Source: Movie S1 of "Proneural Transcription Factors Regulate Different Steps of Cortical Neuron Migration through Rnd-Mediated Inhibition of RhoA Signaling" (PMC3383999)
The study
The authors electroporate DNA constructs into embryonic mouse cerebral cortex to silence or express genes, including the small GTPases Rnd2 and Rnd3, and test what these do in the radial migration of newborn neurons.

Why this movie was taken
It accompanies the comparison of the shape and movement of neurons with and without silencing. The opening label reads "Ex vivo electroporation E14.5 + 1 DIV, Control shRNA": cortex electroporated at embryonic day 14.5, then 1 day in vitro. The text cites the movie for Rnd3-silenced neurons, so a second sequence with Rnd3 shRNA probably follows the control; this is inferred, and the treatment in the last frames is unsure. Greyscale fluorescence, bright = electroporated cells (probably EGFP from the shRNA construct; the marker is not stated for this movie). Single panel. Printed clock 00:00 to 17:50, probably hours:minutes; it may restart if there are two sequences. Frame interval not stated. Scale bar 50 µm.

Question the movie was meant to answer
What shapes do electroporated cortical neurons take and how do they move over time, and does this differ between control and silenced cells?

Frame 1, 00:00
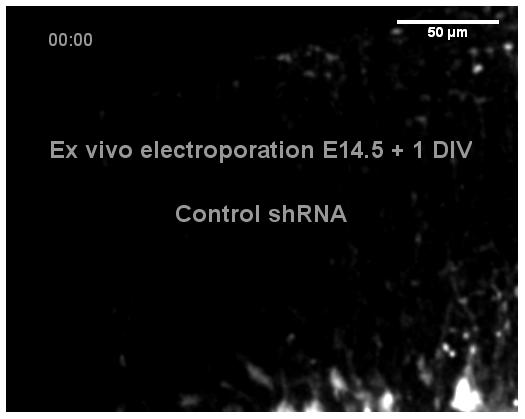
The tissue is a living slice of embryonic mouse cortex, in which newborn projection neurons travel from the germinal zone along the ventricle toward the pial surface. In this tissue, radial glia act both as progenitors and as scaffold, their long fibres spanning the wall. Their neuronal daughters usually pass through a multipolar stage in the subventricular and intermediate zones, then become bipolar and climb into the cortical plate, repeatedly extending a leading process and pulling the nucleus after it. Both steps need tightly controlled actin and myosin contractility. Rnd2 and Rnd3 are atypical Rho-family GTPases that can restrain RhoA signalling, so silencing them tests that control; this control shRNA sequence should supply the baseline.

One day after electroporation, migration through this field has barely begun. The labelled cell bodies cluster along the deep edge, and the brightest tapers into a thick process pointing away from them, as expected of a neuron with a leading process, though a radial glial cell could look similar. Thin, branched and beaded processes reach into the nearly cell-free tissue beyond. The faint specks at the opposite side, about 150 µm away, are probably radial glial endfeet or fibre tips near the pia, which would make that the direction of travel.

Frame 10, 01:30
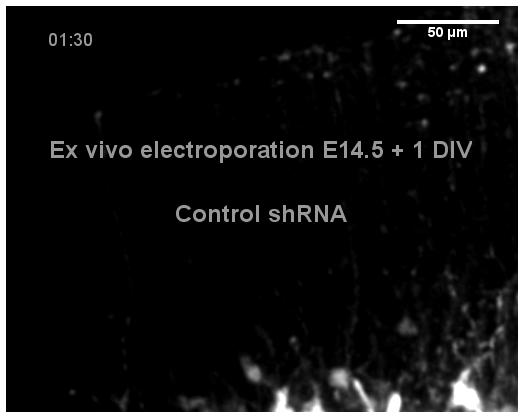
The neurons spend these 90 minutes reshaping their processes more than travelling: the cell bodies at the deep edge stay roughly where they were, while their fine branches change within 10 to 20 minutes. The brightest cell replaces its straight, tapering process with an angled one that divides into several branches, and a pair of bright varicosities beside it disperses in the first half hour. Actin-driven extension and retraction of branches probably underlies this, as in multipolar or newly polarising neurons testing directions.

A neighbouring elongated cell shortens into a rounder body, perhaps withdrawing a process or, if it is a progenitor, preparing to divide; no division is seen. A dim triangular cell, evident from 00:20 about 40 µm above the deep edge, hardly moves, so it may have become brighter or come into focus.

Thin, beaded fibres now stand out running toward the presumed pia. Their straight course fits radial glia, supporting that orientation, though long neuronal processes are possible.

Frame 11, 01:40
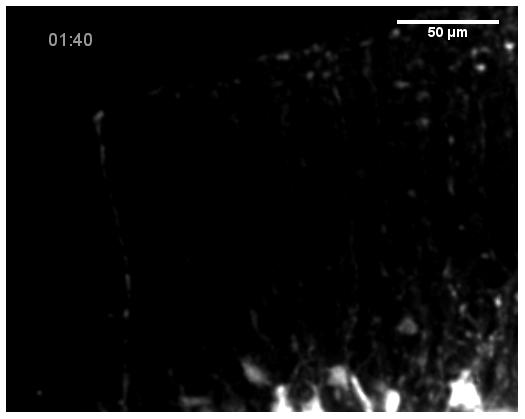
The cell bodies stay in place over these ten minutes while their fine processes keep remodelling, so the control neurons are still in a stationary, exploratory phase. The brightest cell loses much of its angled, branched process, which now appears as a shorter stub with scattered puncta beyond it. Retraction would fit the earlier branch turnover, though a thin branch could also slip out of focus. A dimmer neighbour draws out slightly into a tapered body, perhaps starting to polarise, but one step of this size is weak evidence. The dim triangular cell has not moved.

One thin fibre can now be followed for about 140 µm from the deep edge to a small swelling level with the row of superficial specks. It was already faintly visible, and growth over that length in ten minutes is implausible, so it probably came into better focus. Its straight, beaded course and swollen end fit a radial glial fibre with a pial endfoot, strengthening the proposed orientation.

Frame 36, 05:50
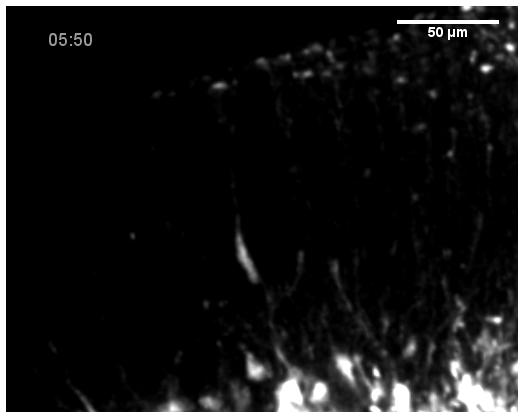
Migration into this field has now begun in the control tissue. By 04:30 one cell stands out above the deep cluster as a slender bipolar neuron. Its cell body, about 25 µm long, then climbs some 10 to 15 µm by 05:50, mostly in the last 40 minutes, behind a thin leading process aimed at the superficial specks. The uneven pace fits saltatory movement, in which actomyosin and microtubule motors probably haul the nucleus forward in bursts. A thin trailing strand may be its rear process or a glial guide. Its origin was not followed.

Beside it, a blunt-tipped process straightens and lengthens by roughly 15 µm from 03:40, consistent with a growth cone leading before its soma moves. More labelled cells crowd the deep edge, while the dim triangular cell narrows and slips about 10 µm deeper, so not every cell is heading outward.

The long fibre breaks into beads, one of which travels deeper before 05:50. That suggests retraction or degeneration, and weakens my reading of it as a stable glial scaffold.

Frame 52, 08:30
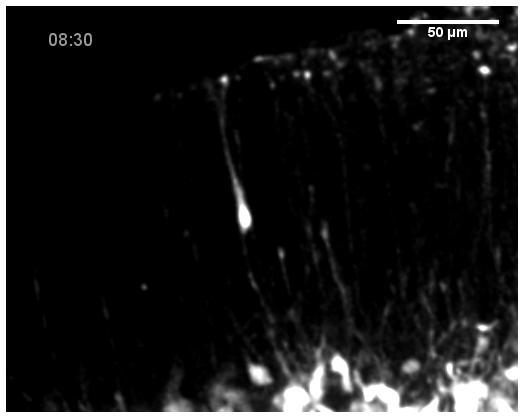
The leading neuron is now clearly migrating radially, carrying its cell body about 20 µm outward in 160 minutes. Its rear advances unevenly: about 10 µm by 06:20, more slowly until 07:40, then another jump by 08:00. Meanwhile the slender body becomes a compact teardrop. At 07:10 a bulge extends ahead of the bright rear, and the bright mass has shifted forward by 07:40. That resembles the nucleus entering a leading-process swelling, with microtubule motors pulling and actomyosin squeezing, though the nucleus is unlabelled.

From about 06:40 the leading process can be followed nearly to the superficial specks, which may anchor it near the pia. Some of those specks could therefore be neuronal tips, not only glial endfeet. The trailing strand persists and could become the axon.

The neighbouring blunt-tipped process grows about 25 µm by 08:00, then appears to draw back about 10 µm with a swollen tip. Another bulbous tip climbs some 15 µm after 07:40. Both behave like exploring growth cones, while most cell bodies remain deep.

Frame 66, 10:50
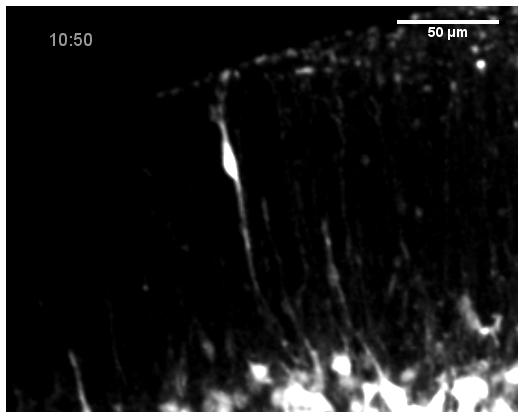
The leading neuron climbs another 25 to 30 µm in 140 minutes (about 12 µm/h), again in bursts. Its soma jumps about 12 µm by 08:50, nearly halts until 10:00, then advances about 9 µm by 10:30. During the halt, the leading process thickens just ahead of the soma, which then elongates into it. This strengthens the earlier picture of a swelling forming first and the nucleus probably being hauled in afterward by microtubule motors and actomyosin.

Because the process still reaches the superficial specks, it shortens as the soma rises, now with a frayed end. That supports pial anchoring and a late shift toward somal translocation, although guidance along glia is not excluded. Its trailing process has thickened and looks more like a nascent axon.

Behind it, one bulbous tip advances about 25 µm, mainly after 09:20, whereas the blunt-tipped neighbour makes little net progress. Another thick process enters from the deep edge by 09:40, and a separate deep cell extends two processes, resembling a multipolar neuron. Most somata remain deep, so exit from the cluster is asynchronous.

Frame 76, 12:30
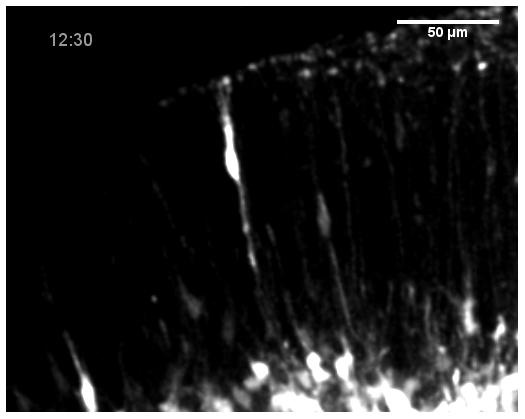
A second control neuron moves its cell body up while the leading neuron pauses, so neighbours cycle out of step. The second neuron's dim swelling, marked by the authors' arrowhead, hardly moves until about 11:20, then climbs some 25 µm by 12:30. Its leading tip gains only about 15 µm, leaving a short spindle with a long trailing process. The blunt-tipped process that has probed this spot without net progress is therefore probably this neuron's leading process, with the soma now following up it; a large travelling dilation remains possible. The other bulbous tip, nearer the leading neuron, stops advancing.

The leading neuron's rear holds still for these 100 minutes as its leading process thickens toward the superficial specks, as before its last jump. A bright stretch spreads down its trailing process, consistent with axon outgrowth or redistributed cytoplasm.

More somata rise at the deep edge, one sliding into its thick process by 11:40. The supposed multipolar cell resolves into two separate bodies by 11:10, probably two neurons; the upper becomes spindle-shaped with a fine outward process.

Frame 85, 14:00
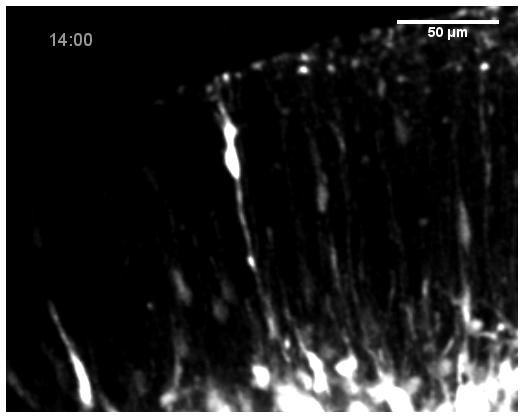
The control neurons keep migrating in alternating bursts. The leading neuron has now held its soma still for about three hours. From 13:20 its thickened leading process condenses into a swelling separated from the soma by a neck, while the tip near the pia narrows and frays. This resembles the dilation that usually precedes nuclear entry, but no nuclear jump has followed; arrest near its final position is another possibility.

The second neuron climbs about 10 µm by 13:20, then stalls. At the deep edge, a dim spindle separates from the bright elongated body by 13:20 and rises another 20 µm by 14:00 (roughly 30 µm/h). A bright, branched remnant and a round knob stay behind, so that body was probably overlapping cells rather than the single neuron I described.

Another bipolar neuron extends its leading process about 15 µm, mostly after 13:20, with little soma movement. A dim spindle lateral to the leading neuron climbs about 16 µm by 13:20, then slips back about 7 µm by 14:00, so forward steps are not always held. The dim triangular cell makes no outward progress: it has sunk some 30 µm since 01:30 and now sits against the deep cluster, moving against the main stream.

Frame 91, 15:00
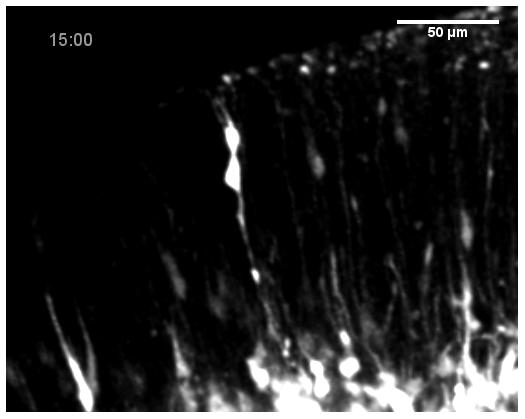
The leading neuron now gives ground while cells behind it advance. Over the hour its soma and the swelling ahead slip together, the soma about 5 µm, away from the pia while the superficial specks hold still, so this is real recoil rather than drift. The neck between them blurs mid-interval, then sharpens by 15:00, and still no nuclear jump follows. Tension along the process, or a loosening pial grip at its frayed tip, could explain it. The bright bead on its trailing process also moves about 8 µm deeper, in two steps by 14:40; it could be axonal cargo, a varicosity or an extending tip.

The second neuron ends its stall, climbing about 16 µm, some 10 µm of that in the ten minutes from 14:30, as a saltatory jump of the soma would. The spindle that rose fastest earlier now pauses, so cells remain out of phase.

At the deep edge, a teardrop-shaped neuron rounds up by 14:20 as a bright swelling forms about 14 µm ahead of it. This resembles the dilation preceding nuclear translocation, although its soma has not moved. Beside the brightest bipolar neuron, another cell's parallel leading process becomes evident.

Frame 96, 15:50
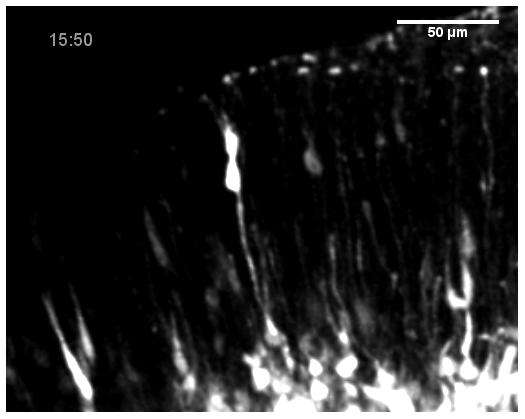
The control neurons stay out of step, some extending processes and others hauling their somata. A club-shaped tip in the mid-slice grows about 28 µm outward, mostly after 15:20, drawing a thin process behind it as an actin- and microtubule-driven growth cone would.

Lateral to the leading neuron, a dim spindle climbs nearly 20 µm and slims. At the far side of the deep edge, the brightest bipolar neuron's soma rises roughly 6 µm while its leading tip holds, so that process shortens as the cell moves up it. Its parallel neighbour condenses into a spindle, and its rear lifts roughly 15 µm clear of the deep edge by 15:50.

The leading neuron remains stalled: its neck thickens, but its rear does not advance. The bead on its trailing process disperses by 15:50, favouring transient cargo or a varicosity over an extending tip. The deep teardrop cell also keeps its swelling without a somal jump, so dilation alone does not trigger translocation promptly.

The bright branched "remnant" now bends into a hook on a stalk from a rounded deep soma, so it is probably that cell's branching leading process, not material left by the departed spindle.

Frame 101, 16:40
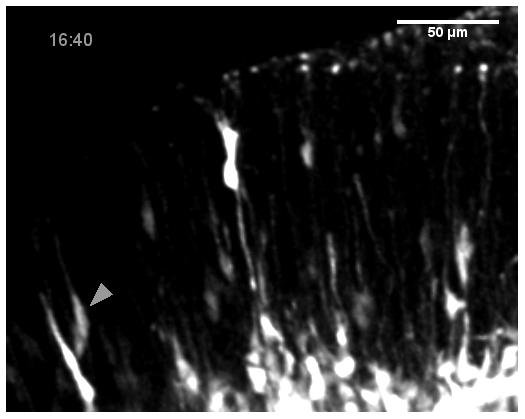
The lateral neuron beside the brightest bipolar cell, now marked by the authors' arrowhead, is preparing to move. It widens about 10 µm further outward while its rear barely advances, and a thin leading process can be followed further ahead. This fits a swelling forming before the nucleus is hauled in, but the nucleus is unlabelled and no jump has followed. Its bright neighbour and the leading neuron keep their somata in place. The bead on the leading neuron's trailing process is bright again at the same place by 16:30, so it behaves as a standing varicosity that dimmed rather than cargo that left.

Other control cells advance out of step. The mid-slice club-shaped tip gains another 15 µm, and the dim spindle lateral to the leading neuron climbs about 14 µm and shortens, nearly all after 16:20. One mid-slice process appears to withdraw about 15 µm by 16:10, then regains that length, perhaps through growth-cone probing.

The bright hook separates: one arm joins the spindle above, while a triangular body with its own outward process stays behind and the stalk below thins. Overlapping cells therefore now seem likelier than one branching leading process.

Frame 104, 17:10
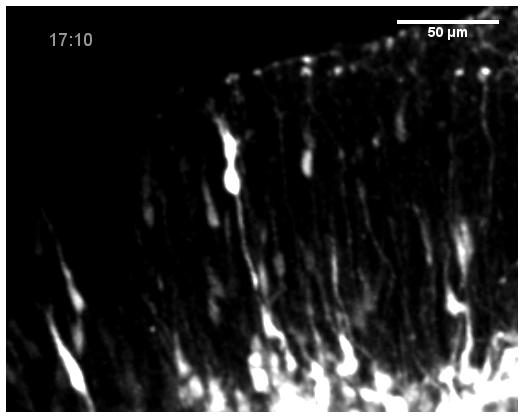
The arrowheaded neuron now shows the two-part shape expected partway through saltatory migration. Its broad spindle resolves by 17:00 into a bright teardrop ahead of a dimmer body, about 18 µm apart across a narrow neck, and its leading process can be followed roughly 10 µm further. A swelling probably leads a lagging nucleus, but two overlapping cells could look alike. Its bright neighbour now carries its widest part some 8-10 µm outward and bares a trailing process, while its leading process shortens, so the soma is probably advancing into it.

The leading neuron stays stalled, but at 17:00 a thin side branch about 10 µm long emerges from the front of its body, beside the frayed leading process, perhaps the first dendritic branch beneath the pia. A dim spindle beside its trailing process climbs 20-25 µm, fastest before 17:00. Many fibres sharpen at that same step, so a focus shift may exaggerate these changes.

At the deep edge, the teardrop neuron's swelling and soma join across a widened neck by 17:00 with little somal advance. Curved stalks link several bodies, including the former hook's triangular body, to deeper somata, which revives the single-cell reading over overlapping cells.

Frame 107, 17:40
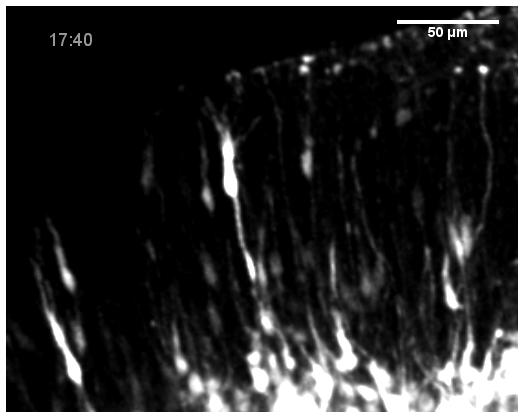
The control neurons keep moving out of step. The leading neuron has opened its neck: soma and swelling merge into one long body. Its rear slips another 3-4 µm deeper by 17:30 and its front does not advance, so this is not a nucleus jumping forward; the cell is more likely relaxing its stretched shape beneath the pia. The side branch at its front reaches 10-15 µm and persists, which fits early dendritic branching. The varicosity on its trailing process swells and shifts about 8 µm outward by 17:30, or another cell climbs along the process there.

The arrowheaded teardrop climbs about 10 µm, mostly by 17:30, while the dimmer body behind it stays put. Their separation grows from 18 to nearly 30 µm, so two neighbouring cells now seem likelier than a lagging nucleus.

Lateral to the leading neuron, one dim spindle climbs about 18 µm and another about 8 µm, leaving a compact soma behind a long leading process, as after somal translocation.

At the deep edge, the thick stalks behind two bodies thin or vanish although those bodies barely advance. Withdrawal of trailing processes is plausible, but overlapping cells or a focus shift remain possible.

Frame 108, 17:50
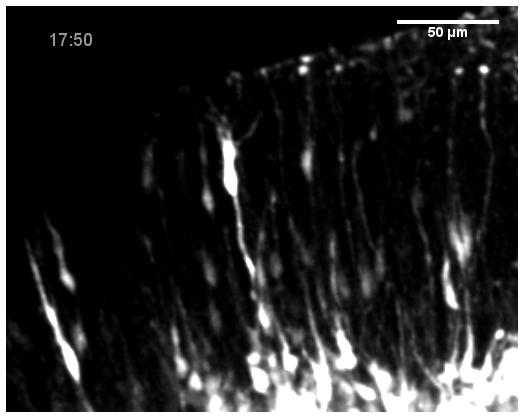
The control neurons mainly rework their processes over these ten minutes, and few somata travel. The leading neuron's rear has gained no ground since about 10:30 and now lies about 9 µm deeper than at 14:00. Its side branch near the pia persists and looks thicker, and the body's front broadens, shortening slightly. That favours a cell settling and starting an apical dendrite, though a longer pause remains possible.

The brightest bipolar neuron's leading process can be followed about 10 µm further while its soma stays put. A deep cell's process thickens and reaches perhaps 15 µm further out. Growth-cone extension fits both, but several other fibres sharpen together, so a focus shift probably exaggerates it. The teardrop below the leading neuron's trailing process climbs only 2-3 µm, and the arrowheaded neuron holds still.

The clock has run without restarting, so this completes the control baseline: mostly slender, radially aligned neurons that advance in bursts, out of step.

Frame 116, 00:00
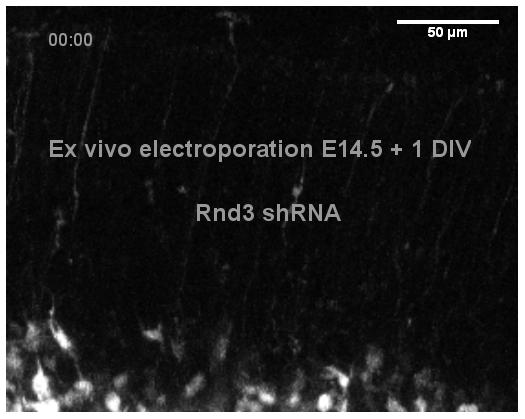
The tissue is now a different slice, electroporated with Rnd3 shRNA, and the clock restarts at 00:00, so the contrast with the last control frame is a change of sample, not neurons retreating. Rnd3 is known to restrain RhoA signalling, mainly through p190RhoGAP, and silencing it raised RhoA activity in cortical neurons one day after electroporation at E14.5 (PMC3939360). Its loss could therefore disturb both actin turnover and actomyosin contraction. How far the protein is depleted here cannot be seen.

As in the control at its start, most labelled somata crowd the deep edge and the tissue above is nearly free of cell bodies. Shapes are already mixed: one spindle has a forked leading process and a thin trailing one, a neighbour is a teardrop with a short outward process, and others look angular or branched. One frame cannot show whether these differ from normal multipolar or newly polarising cells.

Thin radial fibres cross the slice, one ending in a T-shaped expansion about 165 µm from the deep cluster. That fits a radial glial endfoot at the pia, so the silenced tissue appears to retain some radial scaffold.

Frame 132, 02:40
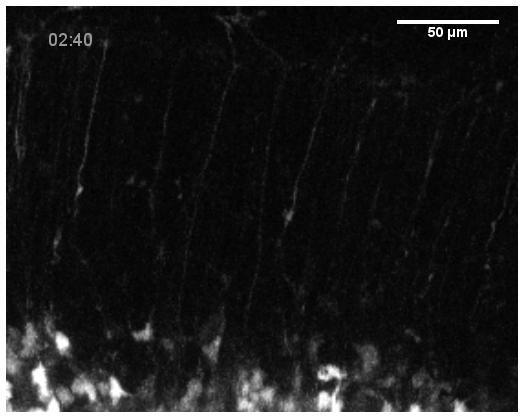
The Rnd3-silenced neurons spend these 160 minutes bending and reshaping their processes, and no cell body leaves the deep cluster. One deep cell's process curls progressively, from a bent stub at 00:00 to a hook by 00:50 and a loop by 02:10, instead of extending outward. The bright spindle's leading process also bends over by 00:50, then is no longer distinct as the soma rounds up; its rear process is lost from view too. A nearby cell becomes triangular and raises a short process without clear travel, since the whole slice has begun to slide slowly sideways.

Raised RhoA activity, through excess contraction or disturbed actin at the growth cone, could produce such curling, but multipolar neurons also probe this way. The control somata were equally stationary at this clock time, so the lack of travel is not yet a defect.

Several radial fibres persist, two now converging on the branched superficial expansion. A swelling on another slides about 12 µm deeper, mostly after 00:50, probably as a travelling varicosity or a retracting process.

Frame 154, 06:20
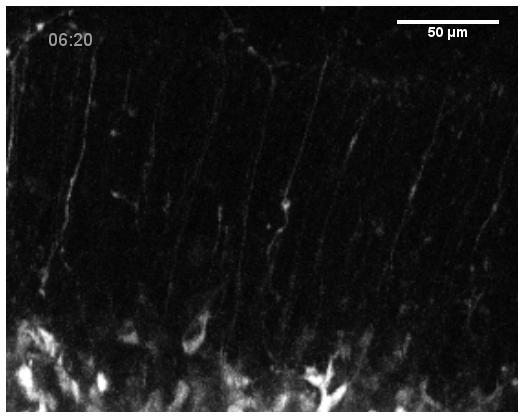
The Rnd3-silenced neurons keep remodelling without leaving the deep cluster, whereas a control neuron had become bipolar and begun climbing by 05:50. This is the first sign of a lag, though one slice per condition is weak evidence.

The authors' arrowheaded cell splits its outward side into two thin arms around a dark oval by 03:20, then thickens into a rim without net climbing. The oval could be a gap enclosed by curling processes or an unlabelled nucleus. The looped cell holds its loop until 05:40, while a branched process grows beside it from 04:30; by 06:20 the area is a thick, forked shape. A small triangular cell raises a process by 03:50, tilts it sideways by 05:10, then loses it. Poorly restrained RhoA could disturb polarisation this way, but overlapping cells may exaggerate the branching.

One radial fibre's swollen lower end descends about 20 µm and now looks continuous with the fibre above, suggesting growth or moving varicosities. The previously sliding swelling shows no further net descent and fibre persists below it, which weakens retraction.

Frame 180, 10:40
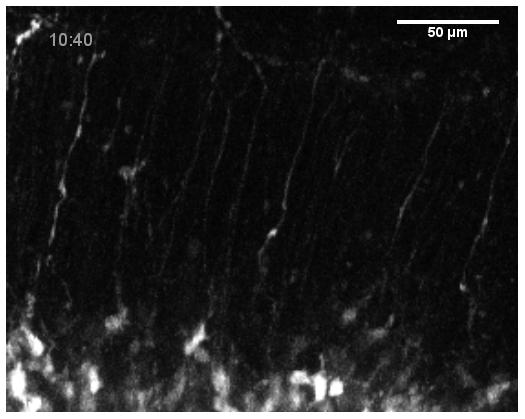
The Rnd3-silenced neurons are beginning to polarise, but their somata still barely travel, whereas the control's leading neuron had already climbed several tens of micrometres by this clock time. The rim-shaped cell loses its dark oval by 07:50 and becomes a teardrop with a tapered outward process, then stays in place. A cell can therefore become polarised without migrating, as if somal traction were impaired or had simply not begun.

A dimmer triangular neighbour turns upright and rises only about 7 µm, while a fine process becomes traceable about 70 µm ahead of it. A tip in line with that process advances, then branches by 10:40, as a probing growth cone would, although continuity is not certain. Other dim bodies become distinct above the deep edge, perhaps through focus.

The forked shape resolves into three bodies, so overlapping cells probably explain it better than one branching neuron. A fibre swelling descends until about 08:30, then partly reverses, favouring a mobile varicosity over retraction.

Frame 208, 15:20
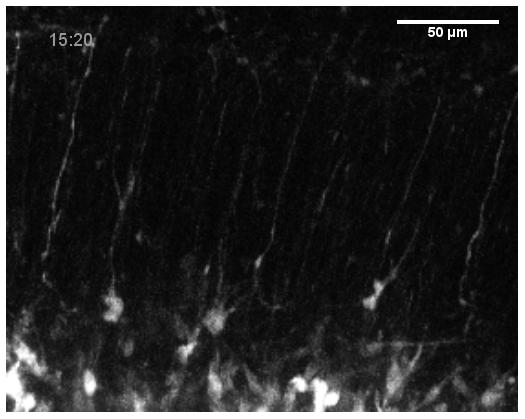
The Rnd3-silenced neurons now grow long leading processes, and some take a single somal step, but none keeps climbing. The oblique cell the authors mark at 13:30 forms a swelling ahead of its rounded soma at 11:00, and the soma has moved about 12 µm into it by 11:40. It then stalls for over three hours, aligning with a radial fibre by 14:30 and pointing along a different oblique process, with a bilobed body, by 15:20. At the top of the deep cluster, a lobe pushes out from about 12:20, and by 14:00 a soma sits 15-18 µm higher, probably after a similar step, though overlapping bodies could mimic this. It then spreads several arms, one long and sideways, beside the former teardrop, which hardly moves.

The triangular neuron, marked at 11:20, spreads into several arms until about 13:50, then rounds up only 5-7 µm higher. Its leading process, now traceable to it, forks about 40 µm ahead. Forked and extra processes are also known in Rnd3-silenced neurons that reach the cortical plate (PMC3939360).

Nucleokinesis is therefore possible but not repeated, which fits faulty cycling between leading process and soma better than failed polarisation. Raised RhoA activity is a plausible cause, unseen here. Some radial fibres end in sideways-bent, branching tips just above the cluster. I previously favoured glial scaffold; exploring neuronal processes are now at least as likely.

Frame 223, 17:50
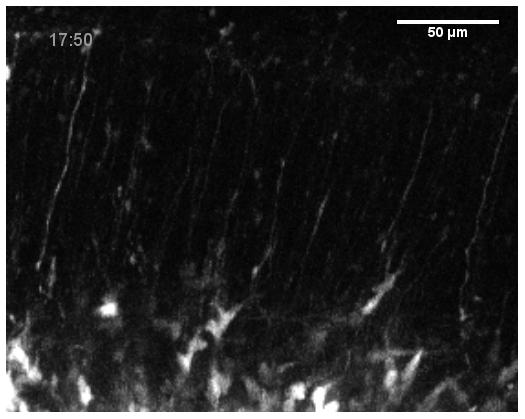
After nearly 18 hours, the Rnd3-silenced neurons still pair active process remodelling with almost no net travel of their somata. The formerly triangular neuron contracts into a compact, bright body by 16:10 and stays put. Its forked leading process persists until 17:00, then breaks into puncta by 17:30 and is largely lost by 17:50. Neighbouring radial fibres keep their brightness over that hour, so retraction or degeneration is likelier than a loss of focus.

The oblique neuron that stepped earlier sends its thin leading process into a fork by 16:00, one arm bending sideways and gone by 16:40. Its proximal process thickens meanwhile, and the bilobed body becomes a slender oblique spindle. The front extends roughly 10 µm, but the rear does not advance relative to the tissue: cytoplasm may be filling the process without effective somal traction. The several-armed cell that rose from the cluster draws out obliquely along one thick arm, while the former teardrop beneath it lengthens in parallel; they overlap until they separate by 17:40, and neither climbs.

Losing a leading process means process stability may suffer as well as soma coupling. Raised RhoA activity could explain both defects. Compared with the control, migration appears impaired, but these are single slices.

